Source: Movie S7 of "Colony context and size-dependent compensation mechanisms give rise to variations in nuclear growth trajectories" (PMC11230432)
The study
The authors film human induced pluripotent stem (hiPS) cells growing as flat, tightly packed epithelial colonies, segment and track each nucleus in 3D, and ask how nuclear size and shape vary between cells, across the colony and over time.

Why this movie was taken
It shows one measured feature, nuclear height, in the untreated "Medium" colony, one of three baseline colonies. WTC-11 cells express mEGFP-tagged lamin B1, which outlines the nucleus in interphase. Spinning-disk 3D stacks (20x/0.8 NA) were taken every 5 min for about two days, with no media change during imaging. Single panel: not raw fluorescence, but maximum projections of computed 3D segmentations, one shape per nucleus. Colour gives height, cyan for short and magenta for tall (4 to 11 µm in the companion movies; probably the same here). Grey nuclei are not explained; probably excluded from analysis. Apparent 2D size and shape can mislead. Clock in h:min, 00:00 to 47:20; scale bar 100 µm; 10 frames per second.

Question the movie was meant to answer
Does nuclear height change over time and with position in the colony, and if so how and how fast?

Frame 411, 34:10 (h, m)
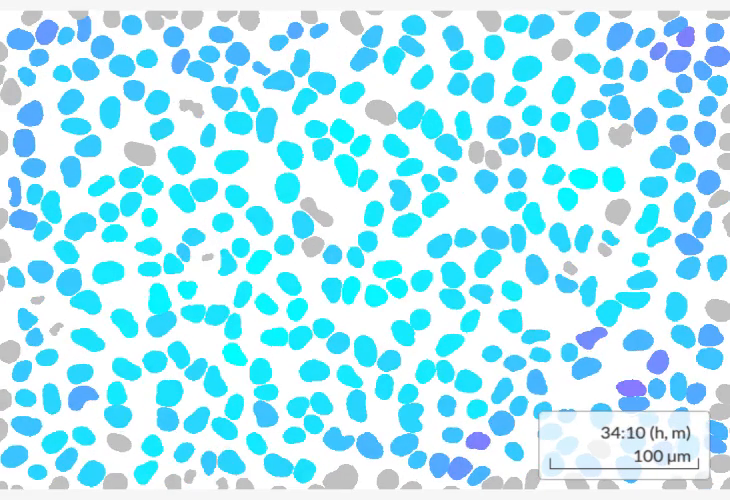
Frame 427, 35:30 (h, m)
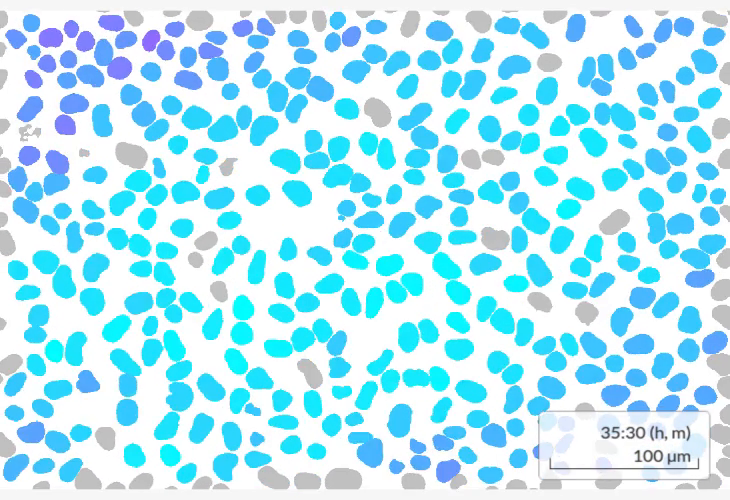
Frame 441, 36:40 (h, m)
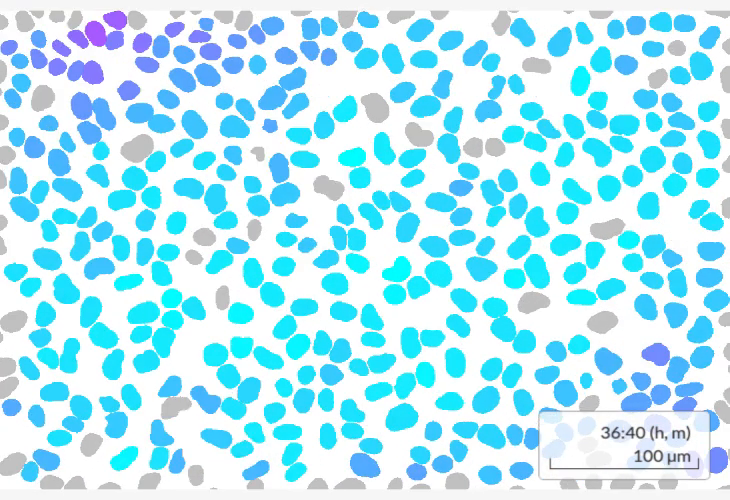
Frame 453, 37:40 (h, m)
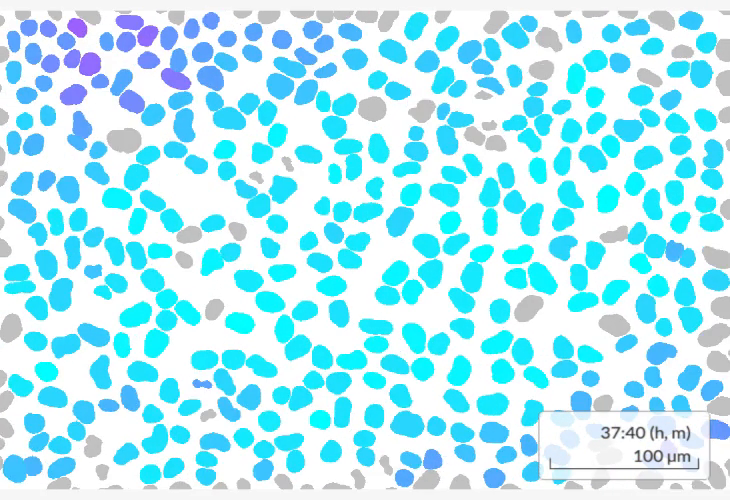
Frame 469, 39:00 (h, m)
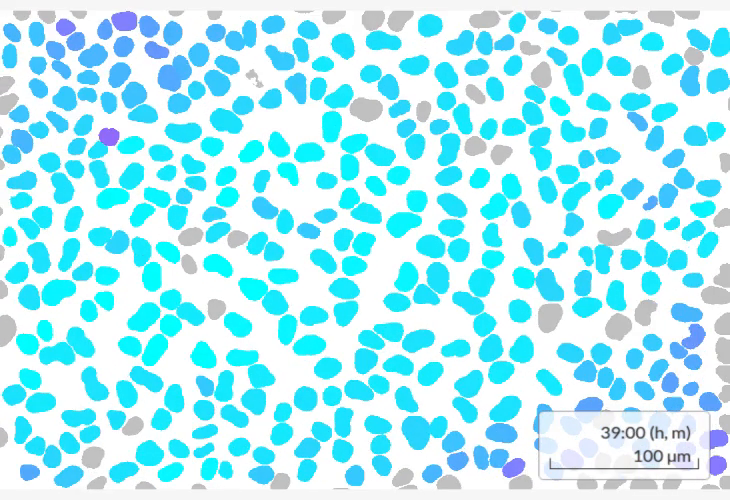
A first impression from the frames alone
An outsized nucleus divides very slowly and both daughters die together hours later. Seen: a nucleus about 25 µm across loses its outline at 33:50, two large unscored nuclei appear at 35:10 after about 80 min (roughly twice the usual gap), and both fragment together from about 40:35 without leaving daughters. Surrounding nuclei crowd and rise from about 5.1 to 6.6 µm by 40:40, then ease. Known: long or abnormal mitosis can trigger arrest or death in other cells. Inference: a polyploid or missegregating parent gave both sisters a shared lethal state, and their removal drew neighbours inward. Because the sisters approach from about 40 to 27 µm before becoming ragged, contraction may precede visible nuclear collapse.

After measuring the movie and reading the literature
Giant cell's two offspring die together, jolting neighbours
In one stem-cell colony, a nucleus that grew for almost 33 hours divided slowly and its two daughter nuclei broke up together five and a half hours later, pulling nearby cells inward; a second such giant also left two nuclei that collapsed together, but its third nucleus lived on, and the paper already reports that long-growing nuclei often have dying daughters.

What could not be tested comes first: there is no DNA, caspase, p53 or membrane signal, so polyploidy, apoptosis and one cell body versus two are inference. One test also went against the first reader: in a second giant, one nucleus survived.

The named event is real (1 of 1). The matching raw movie is media-3, not media-2 as labelled. One nucleus is followed without a missing frame for 32.7 h, from a third of the median area to 2.9 times it: grown large, not visibly born large. From last intact lamin shell to two new nuclei takes about 85 min, against a median of 35 min and a 90th percentile of 70 in 466 putative divisions measured crudely.

Both daughters look healthy for over five hours, deform at frames 488-489 and are fragments by 490-492, with radial streaks and dark debris in bright-field. Neighbours move in 3.1 um in one 5-min step, after 17 steps of almost nothing. Nearby nuclei rise from 5.4 to 6.6 um and largely return within an hour; distant ones do not change. The pull starts with the first nuclear distortion, before full fragmentation; it is not shown to precede it. The slow approach of the sisters earlier did not pull on neighbours.

I then checked other long tracks in this colony. Two giants had products that could be followed; three others could not be judged. The second giant grew 27.2 h, took about 75 min to divide, and formed three nuclei. About 7 h later the two that had formed side by side collapsed in the same frame, with a 1.55 um pull and little height change, while the far nucleus remained intact at least 28 frames longer. So paired nuclear death was seen in 2 of 2, loss of all products in 1 of 2. That favours a shared cell body over a lethal state given to every daughter, but the first pair were up to 56 um apart with separate halos, and 8 of 79 control pairs had an equally empty gap. I leave it open.

The pull itself accompanies 3 of 3 measured collapses in this colony and is strongest at frame 488 among the searched halves of three colonies.

The core is published in the source: Fig. S6 reports 53 long-growth nuclei, with 21 of 42 dividers leaving dying daughters. Figs 2 and 3 show this movie only at other times, and Fig. 3D already relates height to spacing. Pulling by dying cells is known. What is left is a well-resolved joint death and pull, with one similar case, in one colony.

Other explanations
1. One cell with two nuclei, or bridged sisters (about 35%, compatible with the main explanation). For: a third nucleus lay between the sisters in 4 of 63 frames (6%) against a median of 59% in 79 control pairs; in the second giant the two nuclei that collapsed in the same frame had formed side by side at one pole, while the far one survived. Against: 8 of 79 controls were at 2% or less; the first pair were up to 56 um apart and showed two separate halos at 422; giants have more cytoplasm. Decisive test not possible: no membrane marker. 2. Two separate sisters with a common inherited clock (about 45%): fits the first giant, not the second. 3. One dies and triggers the other, or an earlier death nearby triggers both (about 20%): another cell collapsed about 40 min before, to the upper right, with no pull at the sisters before 488; order within 5 min is unresolved. 4. Both entering mitosis: disfavoured, since they fragment with debris and no daughters. 5. Segmentation error, drift or spliced frame: rejected, since raw lamin and bright-field agree and motion elsewhere is near zero.

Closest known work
Nearest is the source, PMC11230432 (opened): same class of nucleus and same daughter fate. Left as new: the shared moment of death, its within-one-pole pattern in the second giant, and the measured pull. PMC8789724 (opened): review of apoptotic hypercontractility putting tension on neighbours; same mechanics, no sister pairs, giants or nuclear height. PMC6411485 (abstract only): undifferentiated human pluripotent cells make mitotic errors and die quickly on prometaphase arrest; here death came hours after division. PMC12815461, PMC12316910 (abstracts only): prolonged mitosis leading to p53-dependent arrest or apoptosis in daughters; different settings. PMC7810754 (abstract only): neighbour actin in apoptotic extrusion.

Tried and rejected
Media-2 and media-5 as matching raw and segmentation movies: a different colony. First sister-following jumped to a neighbour and was discarded, redone in a check, where the left sister is still unreliable at 486. First segmentation and convergence scans returned nothing; replaced by checks. In a check the two side-by-side nuclei merged in segmentation: both seeds followed the larger one, so the small one's continuity rests on inspection of checks, and the far nucleus is unreliable after about 525. Search for synchronous sister death: no close match. General hypothesis that all daughters of a giant share one death: contradicted by the second giant.

